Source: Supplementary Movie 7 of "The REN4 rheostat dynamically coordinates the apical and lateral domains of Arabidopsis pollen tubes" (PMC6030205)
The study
The authors grow Arabidopsis pollen tubes in vitro, which elongate at their tip, and use mutants, tagged proteins, live confocal imaging and modelling to study the GTPase ROP1, the WD40 protein REN4 and clathrin-mediated endocytosis at the plasma membrane.

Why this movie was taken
It is one of a pair on clathrin in fast-growing and slow-growing tubes. The supplement's heading for this movie says fast growing, but its description says slow growing; the main text fits slow growing. One panel shows a pollen tube end, labelled CLC1-GFP. Green is clathrin light chain 1 fused to GFP, a marker of the clathrin machinery. White, yellow and magenta arrows were added by the authors. No clock or scale bar is visible in the frames supplied. The related figure series is given as 16 frames in 1.6 s (about 0.1 s per frame); whether this applies exactly to this file is unsure.

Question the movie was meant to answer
Where is CLC1-GFP in the tube end, and does its distribution change over time?

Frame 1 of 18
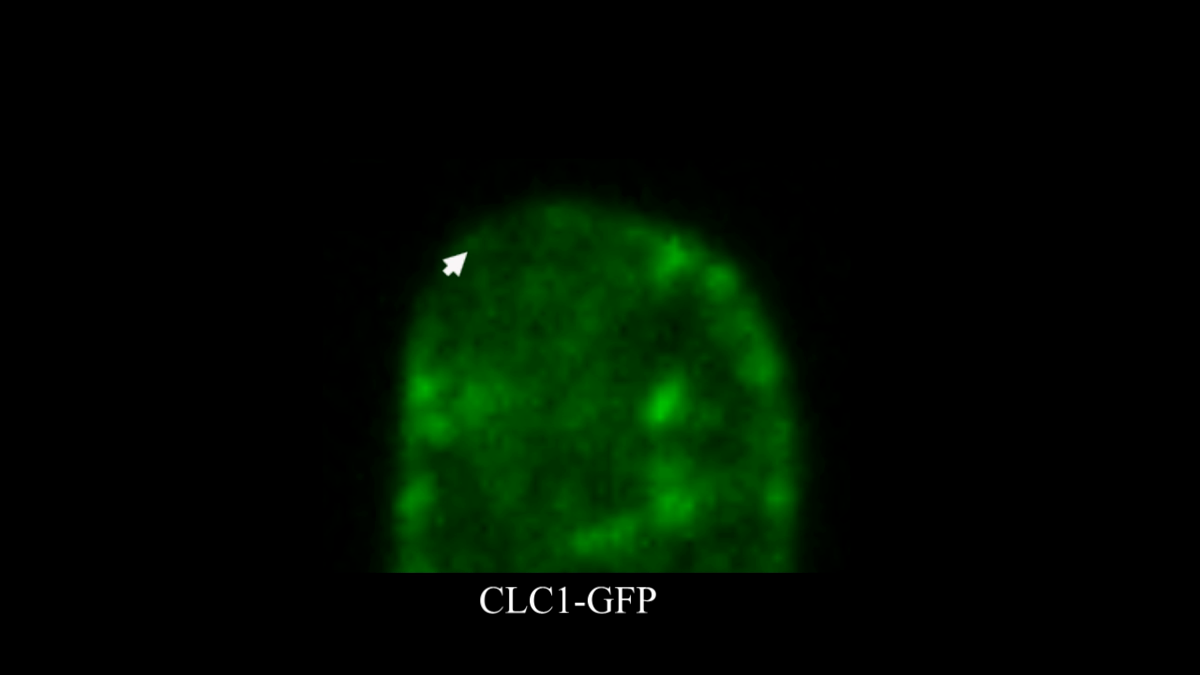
An Arabidopsis pollen tube grows only at its dome-shaped end, where exocytosis delivers membrane and wall material. Active ROP1 GTPase at the apical plasma membrane directs that delivery and, from other work, reinforces its own activation (PMC5698331), so something must keep its domain from spreading. Endocytosis is one candidate: clathrin triskelions, each with heavy and light chains, assemble into coats that help pinch off vesicles, retrieving excess membrane and possibly active ROP1. The study asks how this machinery and REN4 fit together; this movie asks where clathrin sits and whether it moves, probably in a slow-growing tube.

At this moment the tube distributes clathrin unevenly. CLC1-GFP forms discrete patches along the cortex of both flanks, and on one shoulder they reach close to the apex. The opposite shoulder and the extreme tip carry only weak signal, so the cortical pattern is lopsided. The authors' white arrow on that sparse shoulder probably marks a particle at the membrane, but it is too faint here to tell from the haze. On the same side, a brighter spot abuts the inner face of the flank cortex. A diffuse haze through the cytoplasm is probably unassembled or unresolved clathrin, while the brighter bodies deeper inside are probably trans-Golgi network/early endosomes, which also carry clathrin. The cortical patches may be clusters of coated pits, but CLC1-GFP reports clathrin presence, not completed internalisation, and one frame cannot show growth rate or turnover.

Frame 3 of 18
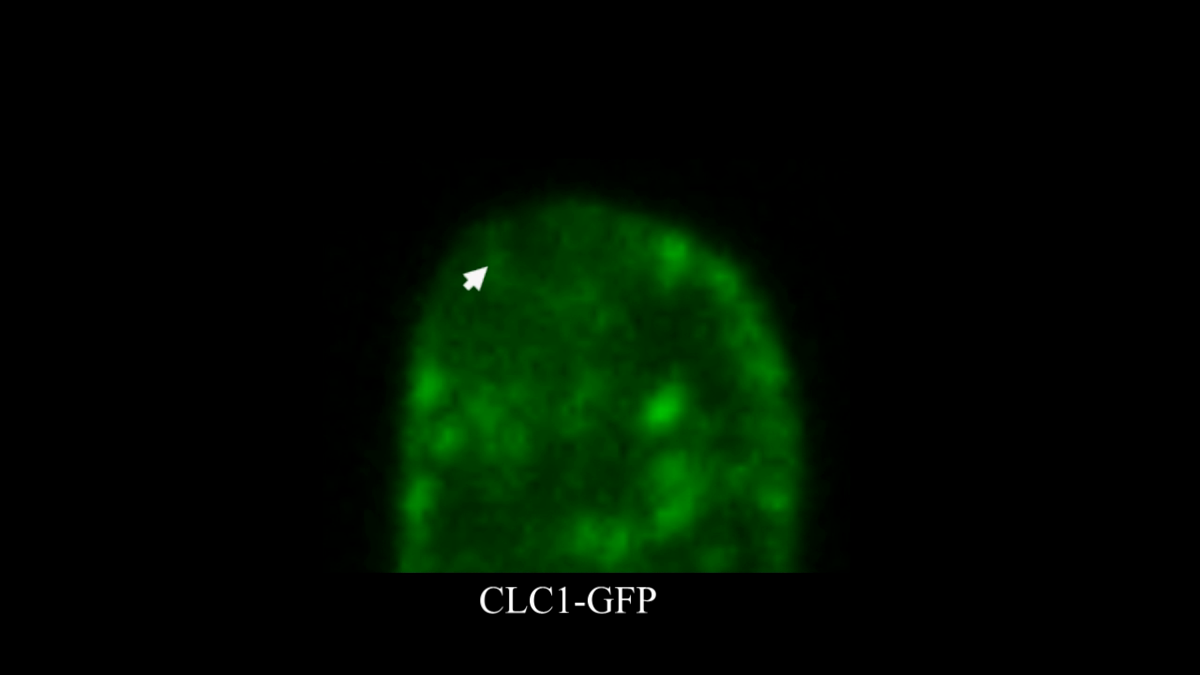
The tube keeps most of its cortical clathrin in place while the clathrin-bearing bodies inside shift, so the two pools behave differently. CLC1-GFP patches persist on both flanks and at the richer shoulder, where the patch nearest the tip stays distinct and its neighbour blends into a more continuous band. The apex shows no clear advance, which fits slow growth but cannot establish it over so short an interval.

Just inside the sparser flank, the spot that abutted the cortex moves inward and rearward by about 4% of the tube's width, while the flank patch beside it holds its distance from the edge. This could be a clathrin-coated structure leaving the flank, or an endosome passing beneath it. Deeper signal nearby breaks into separate spots, and the rear bodies change outline while the brightest one barely moves. If frames are about 0.1 s apart, this is too fast for new coat assembly, since clathrin foci in Arabidopsis roots last about 10 s (PMC5401915). Cytoplasmic streaming, actomyosin transport or focus changes are likelier.

The white arrow moves inward from the sparse shoulder, so the authors are probably following a faint particle leaving the membrane there. That signal does not stand out from the haze elsewhere in the dome, so uptake remains unproven.

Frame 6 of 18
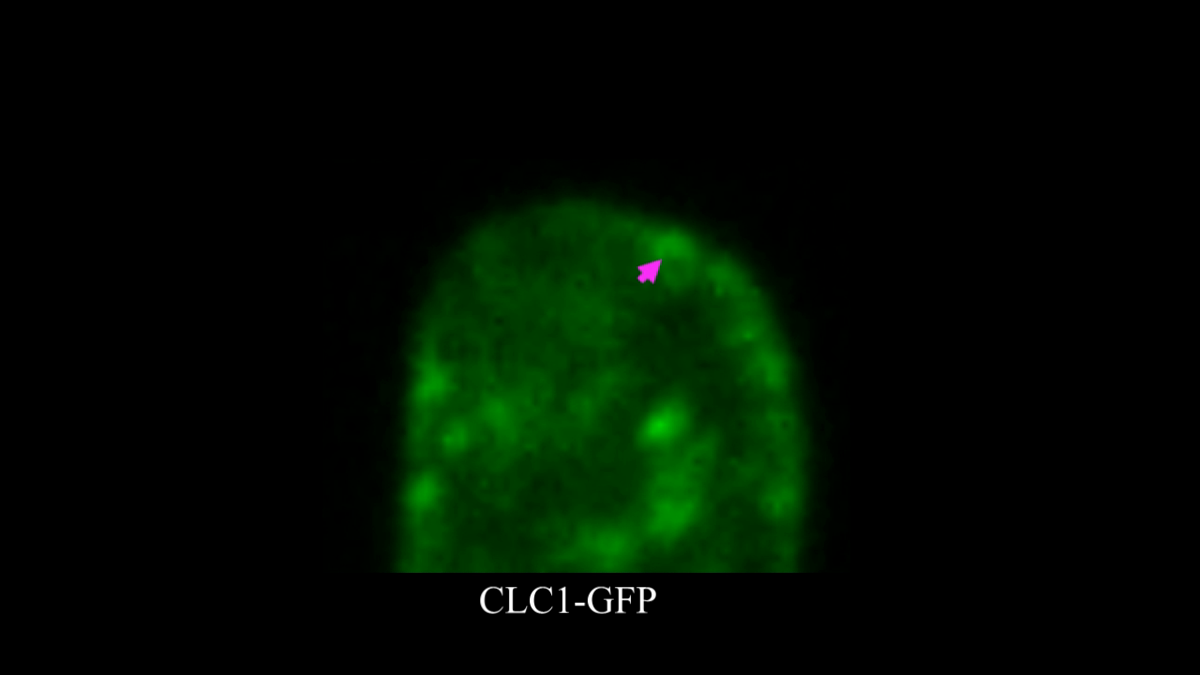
The tube still holds clathrin at its flanks and richer shoulder while the brightest internal body drifts away from the apex by about 4% of the tube's width. The whole tube slides slightly toward its richer side, but the apex keeps its level, so the rearward movement is relative to the cell. A trans-Golgi/early endosome compartment carried in the central cytoplasm could do this, since streaming in angiosperm pollen tubes usually runs rearward there, but one short displacement cannot identify the motor or route.

The CLC1-GFP patch nearest the tip, now followed by the magenta arrow, becomes broader along the cortex, with a fainter lobe facing the cytoplasm. The authors may be tracking membrane uptake, but that inward extension was already present, so nothing has clearly detached. The authors stop marking the faint structure on the sparse shoulder, and it no longer stands out from the haze; uncoating, dispersal or leaving focus are all possible.

The spot beside the sparser flank edges further from the cortex, even after allowing for the tube's slide, so its inward course continues. It dims and returns on the way together with the neighbouring flank patches, which favours focal movement over coat disassembly and assembly.

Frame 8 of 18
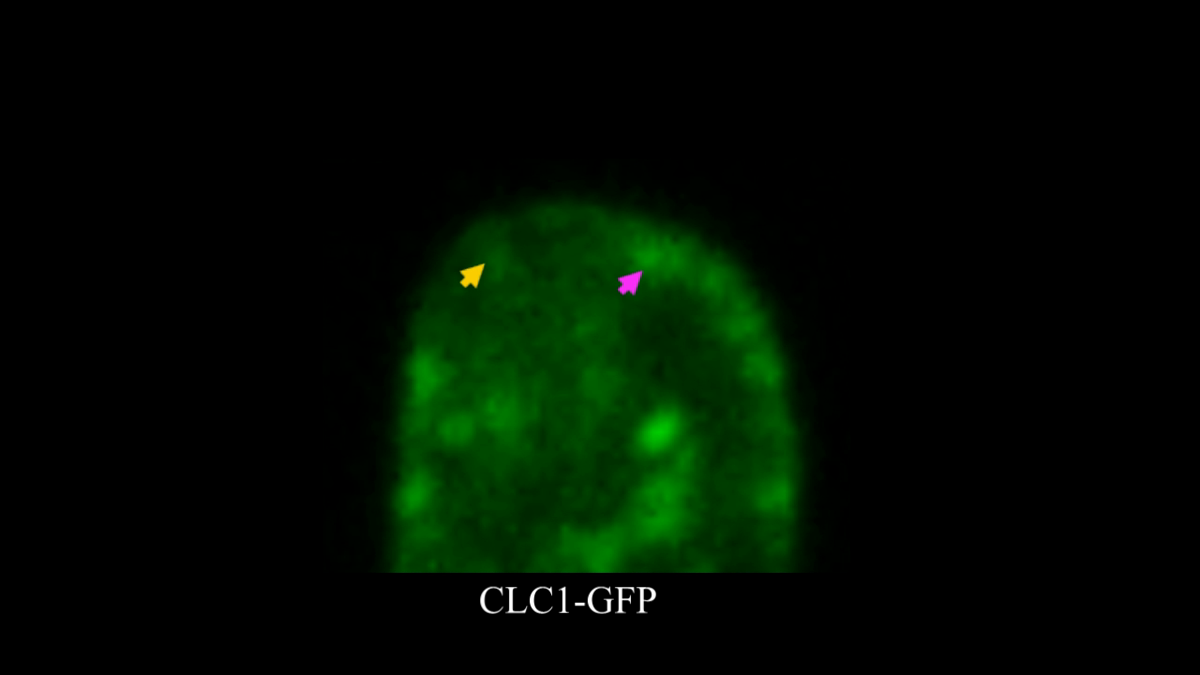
The tube keeps its lopsided clathrin pattern, but the patch nearest the tip is losing its compact shape. CLC1-GFP there keeps nearly the same brightness but spreads along the cortex into two lobes and blends into the band along the richer shoulder. Its peak shifts inward from the apical edge and toward the tube's axis, by about 4% of the tube's width once tube movement is allowed for. Inward movement of newly coated membrane would look like this, as would patch spreading or a change of focus. The signal stays joined to the cortical band, so no separation is visible.

The tube as a whole slips back toward its sparser side in the first step, carrying both flanks with it and accounting for about half of the magenta arrow's sideways path. It then holds still, and the apex still shows no clear advance.

On the sparser shoulder, the yellow arrow starts near the edge and moves inward after that slip has ended, so the authors are probably following another internalisation candidate. A faint spot lies beside it by the end, only slightly brighter than the haze. Frequent faint departures could help keep this shoulder poor in clathrin patches, but that is a guess. The inner-flank spots blur and re-form, the one nearer the cortex staying a little further in than before.

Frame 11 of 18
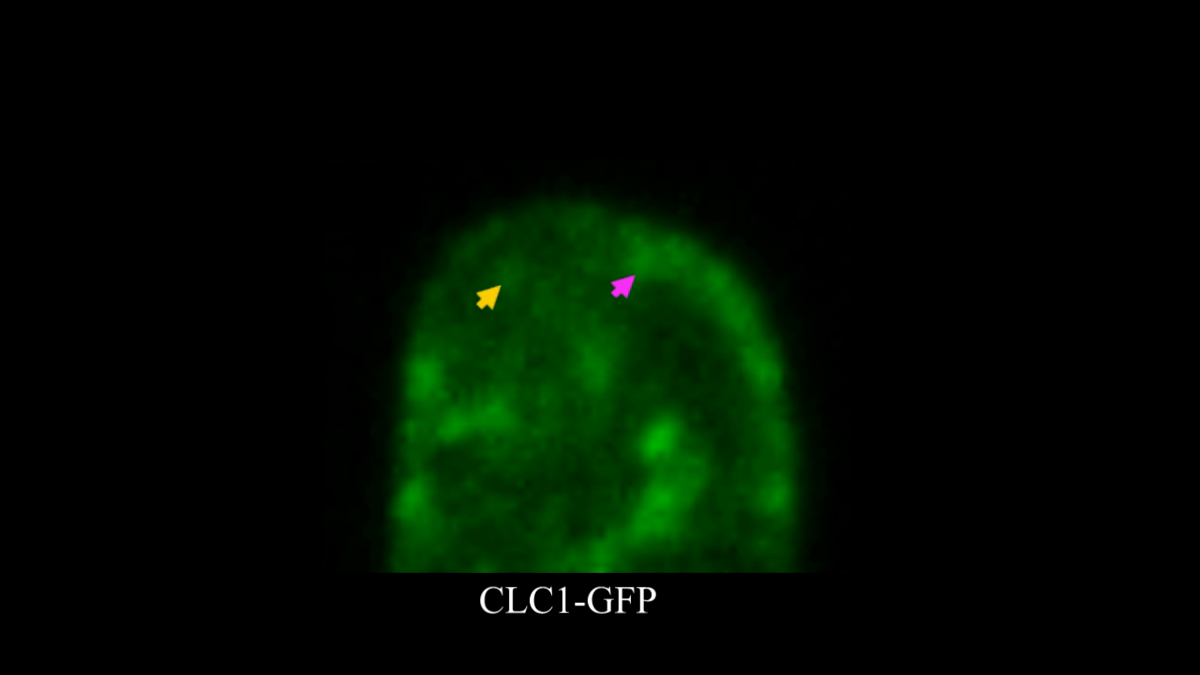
The tube holds its outer clathrin pattern while the internal compartments rearrange, so the fastest changes remain away from the membrane. The flank patches and apex stay nearly in place, so whole-tube drift cannot explain the yellow arrow's continued path inward and rearward. A faint CLC1-GFP spot reappears beside the arrow along this path, which suits a vesicle or small endosome leaving the sparse shoulder, although in any one frame it is close to the haze.

On the richer shoulder, the patches merge into a smoother band with its tip-side end still attached. The signal at the magenta arrow loses about an eighth of its brightness and shifts only slightly, so separation remains unproven; blurring, lateral spread or partial loss of clathrin could produce the same change.

Deeper inside, the two inner-flank spots join into a streak, and a faint central body becomes more distinct. The streak is seen in only two different images, because one frame repeats its predecessor, so it may be brief. The brightest body dims as it edges rearward. These are probably trans-Golgi/early endosome compartments touching, turning or crossing the focal plane; fusion cannot be established.

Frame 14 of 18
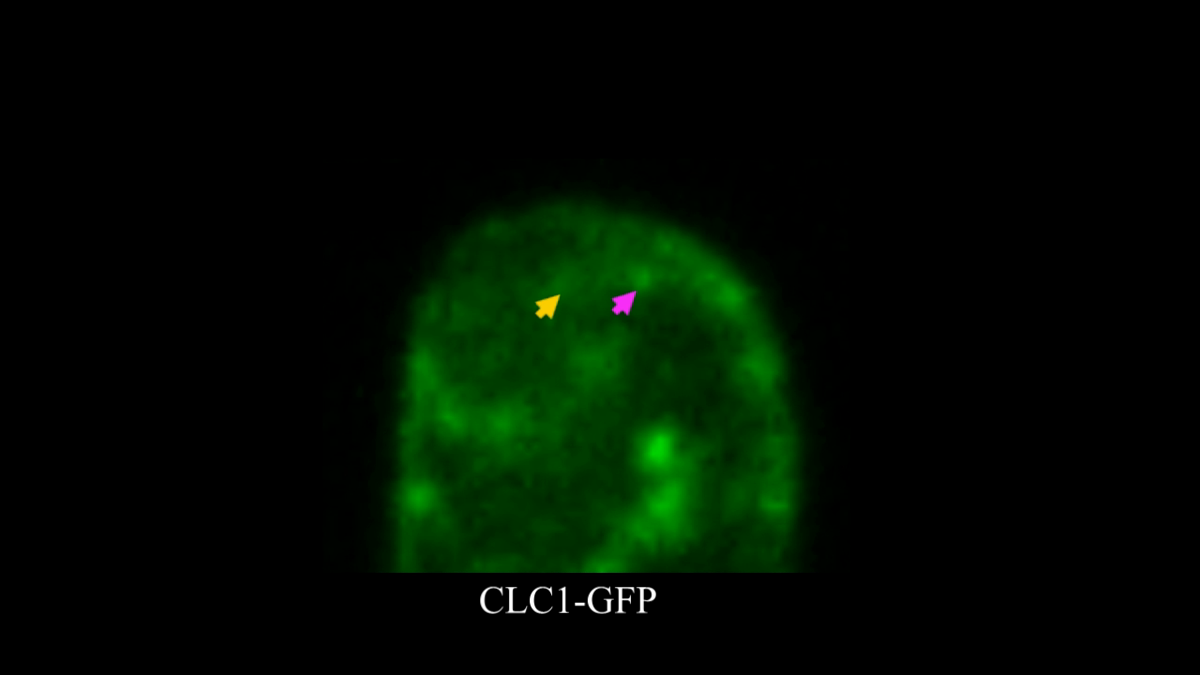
The tube may now be drawing clathrin-bearing material inward from its richer shoulder. CLC1-GFP beside the magenta arrow sharpens into a small spot on the cytoplasmic face of the cortical band, with dimmer signal between it and the edge. Most of its inward shift comes early, then it stays nearly still while becoming more compact. This is the best candidate so far at this shoulder for a budding vesicle or small endosome, but a faint bridge to the band remains, so scission is unproven. The earlier patch had already spread, so the spot need not be the same material.

Further back on the same shoulder, a cortical patch brightens by about a fifth as it slides toward the apex, breaking the smooth band into patches again. Clathrin-coated material moving along or just beneath the membrane would do this, as would one patch fading while its neighbour gains clathrin.

The yellow arrow now travels mainly sideways toward the tube's centre and the richer shoulder, which would suit transport through apical cytoplasm. Its target stays faint but recurs beside the arrow before reaching brighter haze.

The inner-flank streak separates into two spots, so it was not lasting fusion. The brightest body regains its signal as it edges rearward, making focus or reorientation likelier than clathrin loss. The apex still does not visibly advance.

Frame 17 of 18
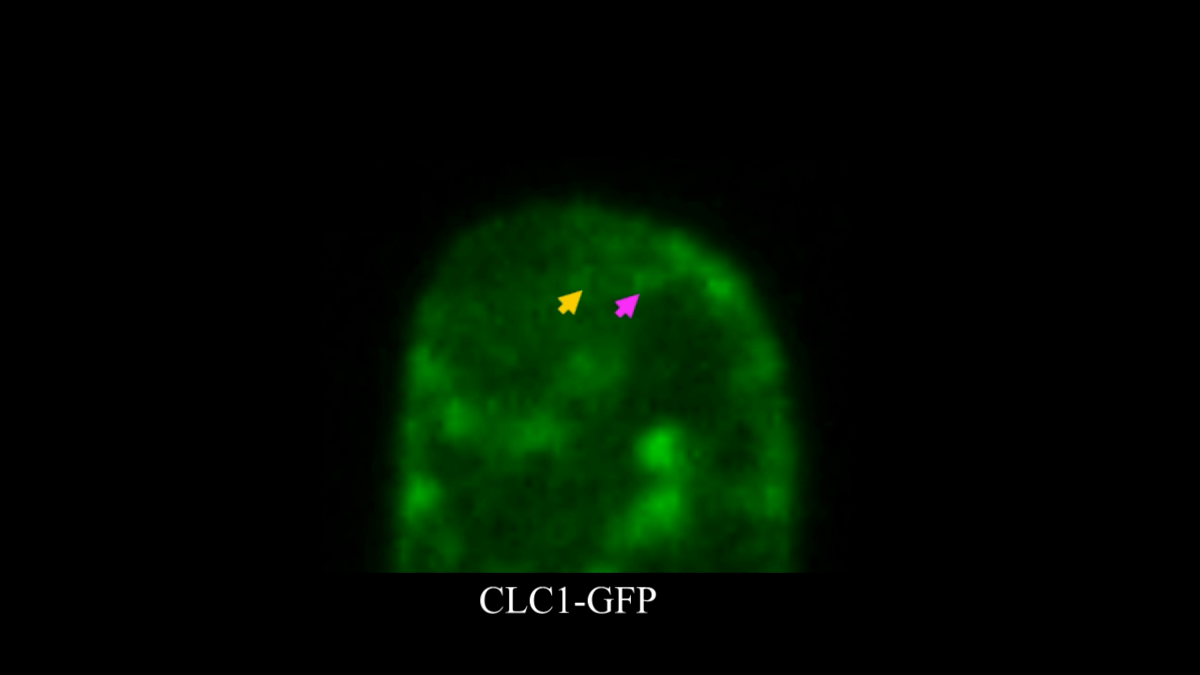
The tube moves one of its internal clathrin-bearing compartments toward the central cytoplasm, while the candidate uptake event at the richer shoulder remains unresolved. The deeper of the two inner-flank bodies shifts inward by about 9% of the tube's width and broadens, in only two image steps because one frame repeats its predecessor. Its neighbour and the flank cortex barely move, so this is not whole-tube drift. Actomyosin transport or streaming of a trans-Golgi/early endosome would fit. The brightest body pauses in its rearward drift.

At the magenta arrow, CLC1-GFP loses its compactness, becoming a fainter ridge still joined to the cortical band. Uncoating, loss of focus or relaxation of an unsevered patch could each explain this, and no vesicle is seen to leave. The yellow arrow approaches the same area and stops there, where its target can no longer be told from the ridge, so its delivery cannot be confirmed.

The sliding patch on the richer shoulder moves a little further toward the apex, brightens slightly and reaches its tip-side neighbour's place, so the two now look like one. This strengthens the lopsided pattern by concentrating clathrin already on that shoulder, or by adding to it. The apex again shows no clear advance.

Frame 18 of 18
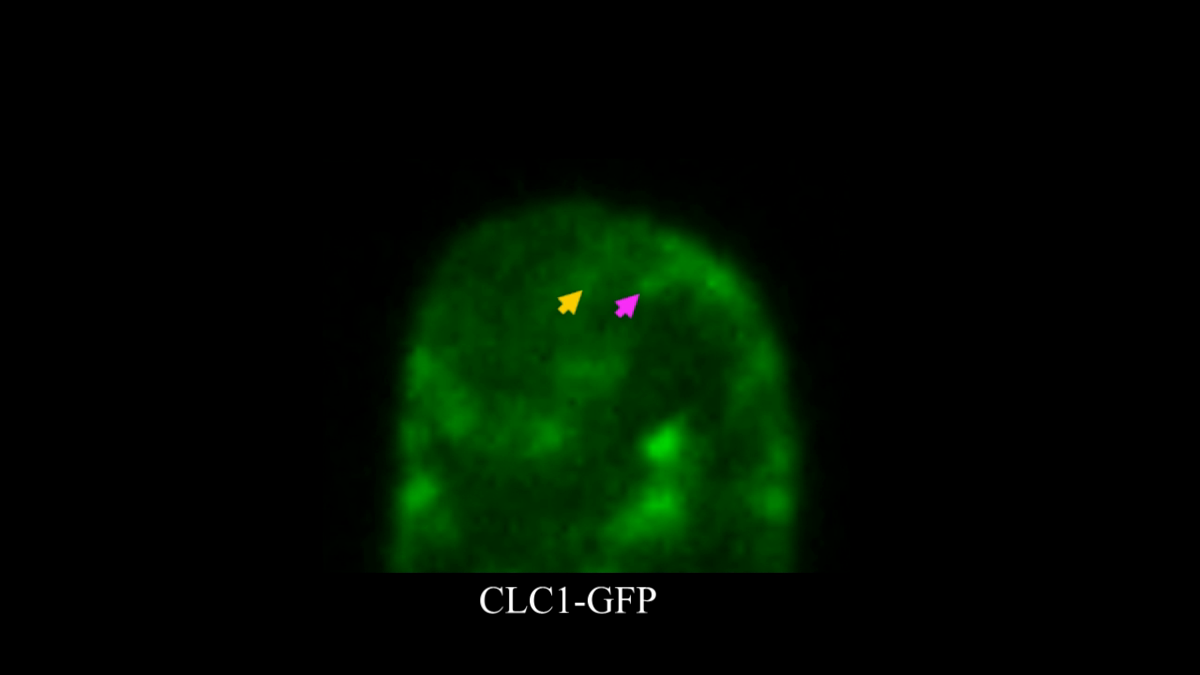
The tube ends the movie with its lopsided clathrin pattern intact and no resolved scission. At the magenta arrow, the CLC1-GFP ridge brightens slightly and stays joined to the richer shoulder's cortical band, which again looks smoother while keeping its brightest patch. The ridge's dimming in the last interval was therefore probably flicker or focus rather than uncoating. Neither arrow moves, and the yellow arrow's target remains lost in the brighter haze beside the ridge.

The deeper inner-flank body edges further inward but becomes compact again, so its broadening did not last, while its inward movement still fits transport. The brightest body tilts and tapers toward the apex with little travel, probably a trans-Golgi/early endosome turning or deforming.

Overall, clathrin occupies the flanks and one shoulder more than the extreme tip. Internal compartments shift and one shoulder patch has moved along the cortex while that pattern holds, and the apex shows no measurable advance. The movie contains 15 different images, so it lasts about 1.4 s if they were taken 0.1 s apart, too short to establish coat turnover or growth rate.

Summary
A pollen tube grows by exocytosis at its apex, directed by active ROP1. Clathrin-mediated endocytosis retrieves membrane and may help confine the ROP1 domain. The 18 frames hold 15 different images (frames 5, 10 and 15 repeat the ones before), so they span about 1.4 s if images are 0.1 s apart, which is unsure. This tube, probably slow-growing, kept CLC1-GFP in patches along both flanks and one shoulder, with less at the extreme tip and opposite shoulder.

The richer shoulder's separate patches (frame 1) merged into a smoother band (frame 11, about 0.8 s). One patch then brightened and slid toward the apex until it met its neighbour (frames 11 to 17). Signal beside the magenta arrow spread and dimmed by frame 11, shifted inward and sharpened at frame 14 (about 1.1 s), but never visibly detached.

Internal clathrin-bearing bodies, probably trans-Golgi/early endosomes, moved more. The brightest drifted rearward by about a tenth of the tube's width through frame 13, then stopped. A deeper body near the sparser flank moved toward the tube's centre, fastest after frame 14. Streaming or actomyosin transport could explain both. The apex showed no measurable advance.

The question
The movie answers partly. It shows clearly where CLC1-GFP is: flank cortex, one shoulder and internal bodies, with a weaker extreme tip and opposite shoulder (all frames, best in 1 and 18). The distribution changes locally, but the lopsided pattern persists.

Several movements suggest uptake without showing scission: signal at the magenta arrow (frames 6 to 14), and an unmarked spot that starts against the sparser flank and moves inward (frames 1 to 8). The yellow target is faint but recurs along its path more than haze would by chance; the white target does not stand out.

The paired fast-growing tube has dim cortex on both sides of its tip and bright flanks further back, whereas this tube carries flank-like signal close to the tip on one side. In the paper's longer CLC1-GFP movie, apical signal falls to about a quarter during rapid extension and returns as growth slows. A review reports the same contrast between active and resting phases (PMC7573165). The pattern here therefore fits slow growth, but it is one tube per condition. The fast tube's apex does not measurably advance in its own clip either, so these clips cannot measure growth rate.

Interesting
First, clathrin is lopsided between the shoulders throughout. This could reflect uneven endocytosis, perhaps preceding a turn, or a tilted focal plane. I am confident of the pattern in this plane, but not of its cause. Three-dimensional imaging with an active-ROP1 reporter, followed through later growth, would separate these.

Second, a shoulder patch brightens and shifts toward the apex along the cortex (frames 11 to 17). It could be a clathrin-bearing body sliding beneath the membrane, or neighbouring patches losing and gaining clathrin. I am fairly sure of the shift, not of its mechanism. Total internal reflection imaging with a plasma-membrane marker would tell surface patches from bodies beneath.

Third, internal bodies move in different directions: the brightest goes rearward and the deeper inner-flank body goes toward the centre, both skirting a clathrin-poor zone beneath the richer shoulder. This could mean separate transport tracks rather than uniform flow, with an organelle, packed vesicles or actin filling the zone. I am fairly sure of the movements and the zone; the rest is a guess. Dual imaging with trans-Golgi, vacuole and actin markers, plus brief latrunculin B treatment, would test this.

